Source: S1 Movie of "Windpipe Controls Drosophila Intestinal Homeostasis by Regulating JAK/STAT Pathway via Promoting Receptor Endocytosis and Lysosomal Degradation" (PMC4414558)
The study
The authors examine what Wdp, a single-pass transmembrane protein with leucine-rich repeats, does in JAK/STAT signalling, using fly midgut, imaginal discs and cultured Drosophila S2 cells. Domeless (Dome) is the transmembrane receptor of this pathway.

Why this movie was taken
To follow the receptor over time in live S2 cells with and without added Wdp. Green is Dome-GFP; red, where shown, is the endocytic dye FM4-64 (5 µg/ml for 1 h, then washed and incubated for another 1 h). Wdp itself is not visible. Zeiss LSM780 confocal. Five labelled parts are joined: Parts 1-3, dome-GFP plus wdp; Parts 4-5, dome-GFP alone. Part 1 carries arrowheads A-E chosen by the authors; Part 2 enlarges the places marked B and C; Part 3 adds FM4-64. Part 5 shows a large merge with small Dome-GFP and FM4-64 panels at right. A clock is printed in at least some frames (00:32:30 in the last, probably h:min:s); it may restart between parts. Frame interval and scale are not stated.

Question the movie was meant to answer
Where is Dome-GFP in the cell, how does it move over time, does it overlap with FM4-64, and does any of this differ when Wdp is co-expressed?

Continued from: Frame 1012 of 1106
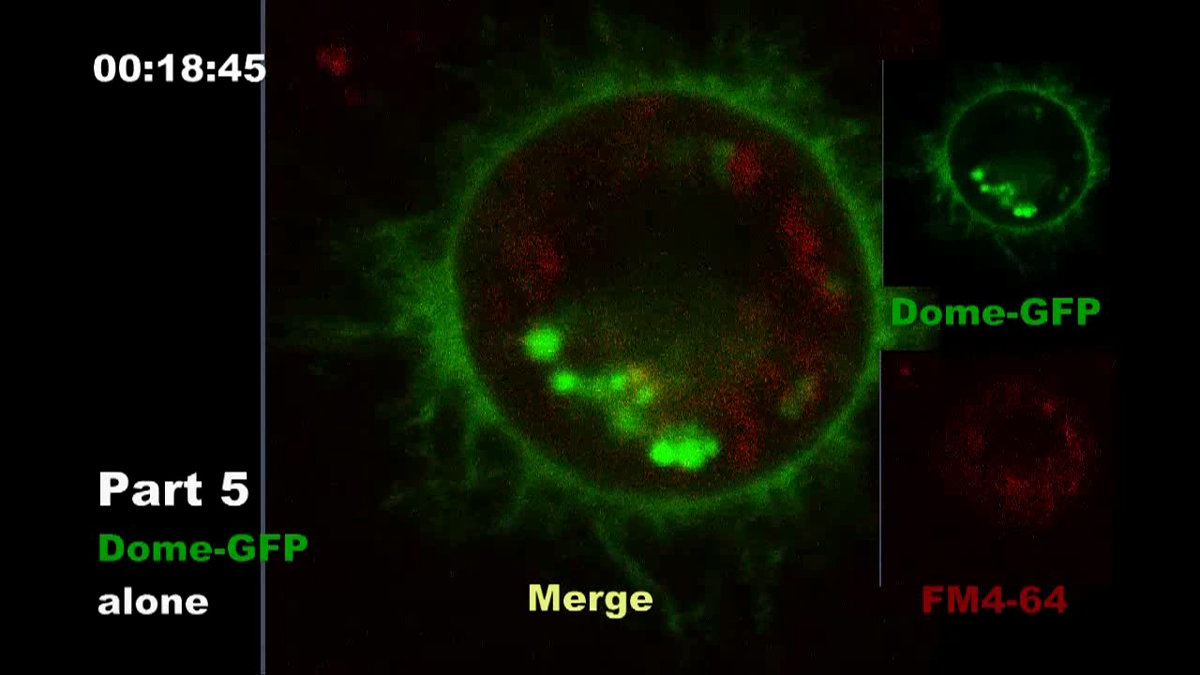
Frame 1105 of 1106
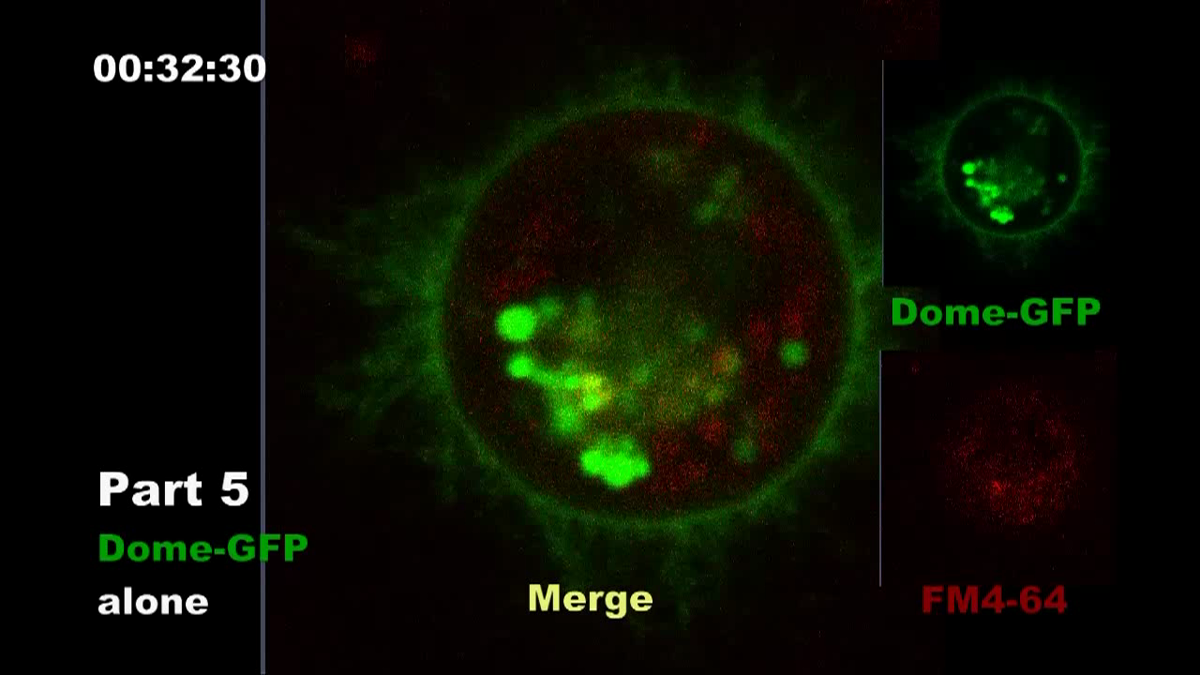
Without added Wdp, Dome stays in a continuous, nearly dye-free layer at the plasma membrane to 32:30, at about half its starting brightness but with no B- or C-like spot.

Inside, a minority of the receptor does lie on the endocytic route. The inner end of the chain keeps its FM4-64 overlap as the chain fades and returns, and a body across the central haze carries both signals from about 25:00. The lobed group, the round body and the body that replaced one near the opposite membrane hold little dye. That last body could be an endosome filled after the wash, but its inward travel remains unproven. The staggered fading and recovery repeat Part 4, so focus is still the likeliest cause.

Together, the cells fit Wdp shifting Dome from the surface into cortical endocytic compartments. This could limit JAK/STAT signalling, although studies in flies disagree on whether endocytosis raises or lowers pathway activity (PMC10112927). With only single cells, and bleaching and focus unresolved, the movie does not demonstrate faster uptake or lysosomal degradation.

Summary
Dome starts JAK/STAT signalling from the cell surface, where it binds Unpaired ligands, so delivery, endocytosis, recycling and degradation help set how strongly a cell responds. In the Wdp-expressing S2 cell, Dome lay mostly in internal bodies, with only a faint surface outline. Cortical spots B and C emerged at about 10 min, C from a receptor-rich membrane stretch. Both lasted to 32:30, and B kept brightening at a steady depth beneath the edge, probably as an early endosome. The deeper bodies dimmed, partly gradually and partly in sudden steps of about 20 s that struck single bodies or touching neighbours. In Part 3, the same cell, A and D gained FM4-64 while dye faded elsewhere; in A, dye and Dome separated by about 10 min. Other Dome bodies, including B, had little dye.

In the cell without added Wdp, Dome formed a continuous surface layer, extending into restless projections, from 0:00 to 32:30. The layer dimmed to about half but no B- or C-like spot condensed from it. Internal bodies came and went, mostly with focus, and only a minority overlapped FM4-64. Parts 4 and 5 are the same recording.

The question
The movie answers this partly. Dome's location differs clearly between the two cells: mostly internal with Wdp (frame 1), but continuous at the surface without it (frames 688, 889, 1105). Receptor gathers into lasting cortical spots only in the cell with Wdp (frames 310, 442), although the brighter surface layer without Wdp could hide small ones. Sustained inward travel was not shown in either condition: B kept its depth, and the one inward step without Wdp coincided with a focus change (frame 871). FM4-64 overlap is partial in both (frames 445, 583, 889, 1105), so the movie does not show that Wdp increases it. The results fit Wdp moving Dome into endocytic compartments. However, with one cell per condition, unknown expression levels, bleaching and focus drift, faster uptake and lysosomal degradation remain unproven.

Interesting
1. Receptor-bearing projections surround the cell without added Wdp but are not evident with it. Wdp may alter the cortex, or the projections may be unseen because they carry too little Dome. I am unsure which. An independent membrane marker and an actin label, with Wdp added or depleted, would tell.

2. In A, Dome faces inward and FM4-64 faces the membrane; in the neighbouring body, dye lies to one side along the edge. Endosomes may sort receptor into separate domains, or different compartments may dock. The offset is probably real, because its direction varies and D shows none. Super-resolution or electron microscopy with Rab5, Rab7 and Rab11 markers could separate these.

3. B and C last about 20 min, far longer than clathrin-coated pits (about 1 min) or plaques (about 4-5 min) in cultured mammalian cells (PMC2731173). They may be early endosomes held near the cortex, or stable sites of repeated uptake. I am moderately confident that they are not single pits. Dual imaging with clathrin and Rab5, pulse-labelling of surface Dome and blocking dynamin (shibire) would test this.

4. With Wdp, several deep bodies lost much of their signal within about 20 s while the rest of the cell was unchanged, which bleaching or whole-cell defocus cannot explain. Acid quenching, rupture (perhaps from the laser) or local movement out of plane could. A similar loss occurred without added Wdp, so this need not depend on it. Volume imaging, an acid-stable tag and a lysosome marker would distinguish them.

